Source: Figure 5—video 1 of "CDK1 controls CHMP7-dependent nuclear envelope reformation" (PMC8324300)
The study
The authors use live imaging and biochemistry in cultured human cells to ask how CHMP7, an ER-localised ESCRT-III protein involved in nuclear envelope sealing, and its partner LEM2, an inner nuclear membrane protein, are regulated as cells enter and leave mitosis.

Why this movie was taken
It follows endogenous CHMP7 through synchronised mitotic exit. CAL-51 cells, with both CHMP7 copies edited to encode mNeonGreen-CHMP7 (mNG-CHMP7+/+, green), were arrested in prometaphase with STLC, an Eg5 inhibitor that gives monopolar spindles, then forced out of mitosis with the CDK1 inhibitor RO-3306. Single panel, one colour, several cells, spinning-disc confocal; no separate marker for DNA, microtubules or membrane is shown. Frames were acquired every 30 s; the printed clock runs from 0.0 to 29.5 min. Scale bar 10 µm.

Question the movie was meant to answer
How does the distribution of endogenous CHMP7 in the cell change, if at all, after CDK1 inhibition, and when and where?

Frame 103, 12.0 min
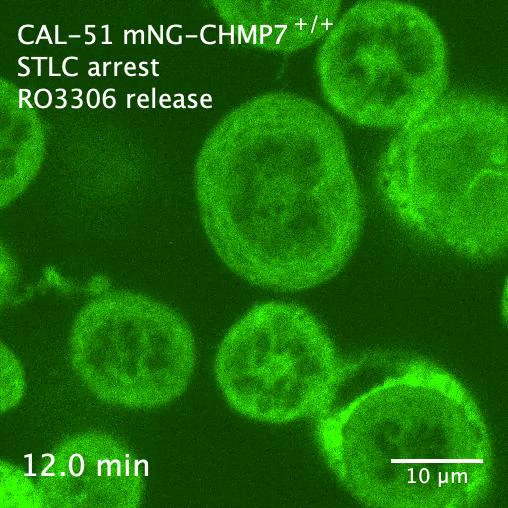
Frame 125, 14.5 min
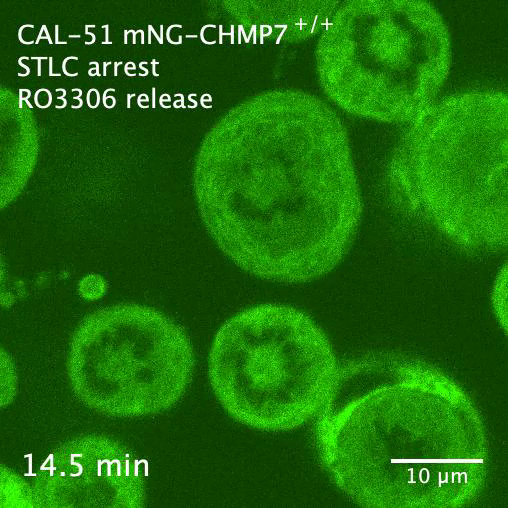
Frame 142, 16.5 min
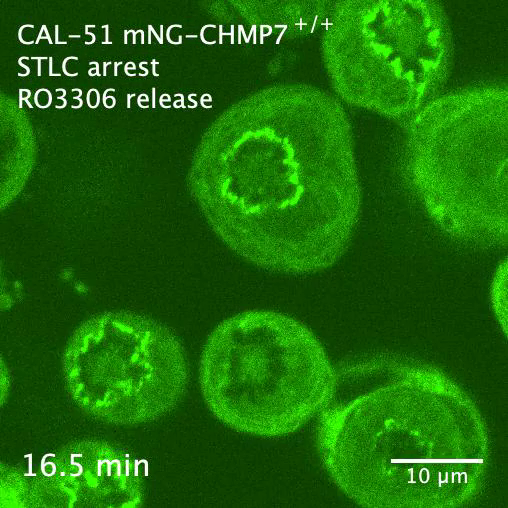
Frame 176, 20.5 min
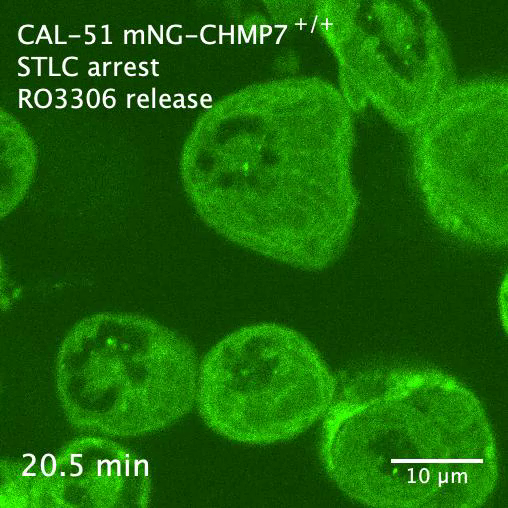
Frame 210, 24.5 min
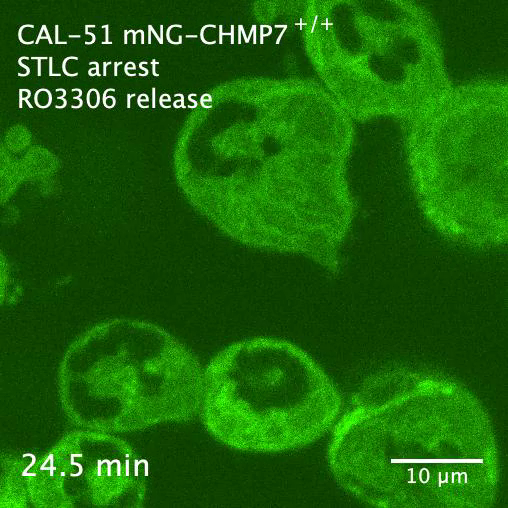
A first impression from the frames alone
The late-starting cell loads CHMP7 in a faster, thicker, less ordered burst. Seen: the lower-middle cell has a ring but no rim at 16.5 min. By 17.5 min it has a thick CHMP7 band with spokes that covers outer and inner parts almost together, and by 18.5 min it has separate puncta. The large oval cell takes from about 15.0 to 19.0 min to go from first puncta through outer and inner rims to puncta. Inference: during the delay, membrane and LEM2 may reach both faces, so release of CHMP7 triggers assembly everywhere at once. That would separate substrate preparation from CHMP7 licensing. The alternative is a differently tilted shell that collapses both faces into one plane.

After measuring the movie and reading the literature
Late cell's CHMP7 still loads the outside first
One late-starting cell that seemed to coat its chromosomes with CHMP7 on all faces at once is seen to begin on the outside at a time point the first reader did not have; the signal then moves inward faster than in two neighbours, for a reason not tested here.

When CDK1 is inhibited in cells held with a single-pole spindle, CHMP7 briefly coats the chromosome shell while the nuclear envelope reforms. The first reader saw one late cell apparently coat both faces at once and proposed that membrane and LEM2 were prepared during the delay. That cause cannot be tested here: the cell has no LEM2 channel, DNA marker or z-stack.

The cell is the last of five measurable cells to start (20% onset 16.7 min, against 15.2-16.5), and at 17.5 min it shows a thick network. But the overview skipped one 30 s time point. At 17.0 min there is a patchy outer rim and no visible inner rim, with bright signal mostly outside the dark shell. Outer-to-inner movement was measured in 3 of 3 cells, including this one, and looks the same by eye in a fourth.

Some measurements favour the first reader. Mean radius falls 1.15 um in one interval, against largest steps of 0.66 and 0.61 um in the two neighbours, and the wave is the shortest of five, 1.77 min against 1.81-2.19. The 17.0 min radius is biased outward by bright ER, and the rim then covers only 0.61 of sectors. Others do not: rise time is ordinary (0.75 min against 0.45-1.18), band area equals the oval's, and radial spread is matched by lower-left at 17.0 min. Saturation reaches 11-12% of bright pixels.

A tilted shell may explain the thick band, but this is inference. The central hub fades from 1.20 to 0.86 of cytoplasm as the band appears; yet it later recovers, and the dark area also shrinks in the oval, so focus and ER exclusion cannot be separated.

The link with delay did not repeat in the two movies that could test it. The latest of three HeLa cells (18.8 min) is outer-first by eye and lasts 2.46 min. The one nocodazole cell starts early (14.6 min), is outer-first by eye, and lasts 1.24 min. Over eight STLC cells onset does not predict width (rho about -0.1, p at least 0.74), pooling two lines. Within five CAL-51 cells it does (rho -0.8 to -0.9), from one field with one compromised cell.

The paper already reports the spindle-distal to spindle-engaged wave with mean onset and duration and shows the oval cell. CC2D1B depletion already uncouples ESCRT timing from membrane deposition. What remains is an unproven link between late start and a shorter wave.

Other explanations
1. Delay prepares both faces, so CHMP7 fires everywhere at once: about 0.05. Against: outer-first at 17.0 min in the 1 cell on which the claim rests; latest HeLa cell (18.8 min) outer-first by eye, FWHM 2.46; early nocodazole cell (14.6 min) FWHM 1.24, but that is another drug. In one HeLa cell LEM2 and CHMP7 appear in the same time points by eye, not measured. For: fast inward step. LEM2 untested here. 
2. Later onset gives a mildly shorter wave with order kept: about 0.15. For: 5 CAL-51 cells, onset against FWHM rho -0.8 to -0.9, one field, one cell partly under the scale bar. Against: all 8 STLC cells rho -0.05 to -0.14, p 0.74-0.91, though this pools two cell lines. 
3. Smaller cell, shorter path: about 0.3 as a contributor, not tested (cell-area measurement failed). Against: lower-left is also small, FWHM 2.19. 
4. Display saturation alone: about 0.1.

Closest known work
PMC8324300 (source; passages and two figures opened) is nearest: the same wave in the same cells, with mean onset and duration. Left as new: only a cell-by-cell relation of onset to wave length, which is not established here. 
PMC6286407 (CC2D1B; passages opened): depletion brings GFP-CHMP7 more than 4 min early and uncouples it from ER deposition without significantly changing CHMP7 persistence. Same idea of separating membrane deposition from ESCRT timing; differs in being depletion, bipolar, and early rather than late. 
PMC5069351 (passages opened): origin of the edited CAL-51 line; no monopolar wave in what I read. 
PMC10668030 and PMC12607486: search hits only, not opened.

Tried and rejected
Per-cell threshold counts included peripheral ER, so a local-background measure replaced them. Assembly-curve scripts failed or picked late ER as the lower-middle peak, so the window was limited to 16-20 min and run at four thresholds; that window was chosen after seeing the failure. Cell area and ring-to-cell distance are invalid because neighbouring cells merged. Ring centres for a check were hand-set and not blinded. The bottom-left cell lies under the clock and was not measured. Not done: radial order in lower-right, upper-right and HeLa cells; a LEM2/CHMP7 time course in Fig 1 video 1.

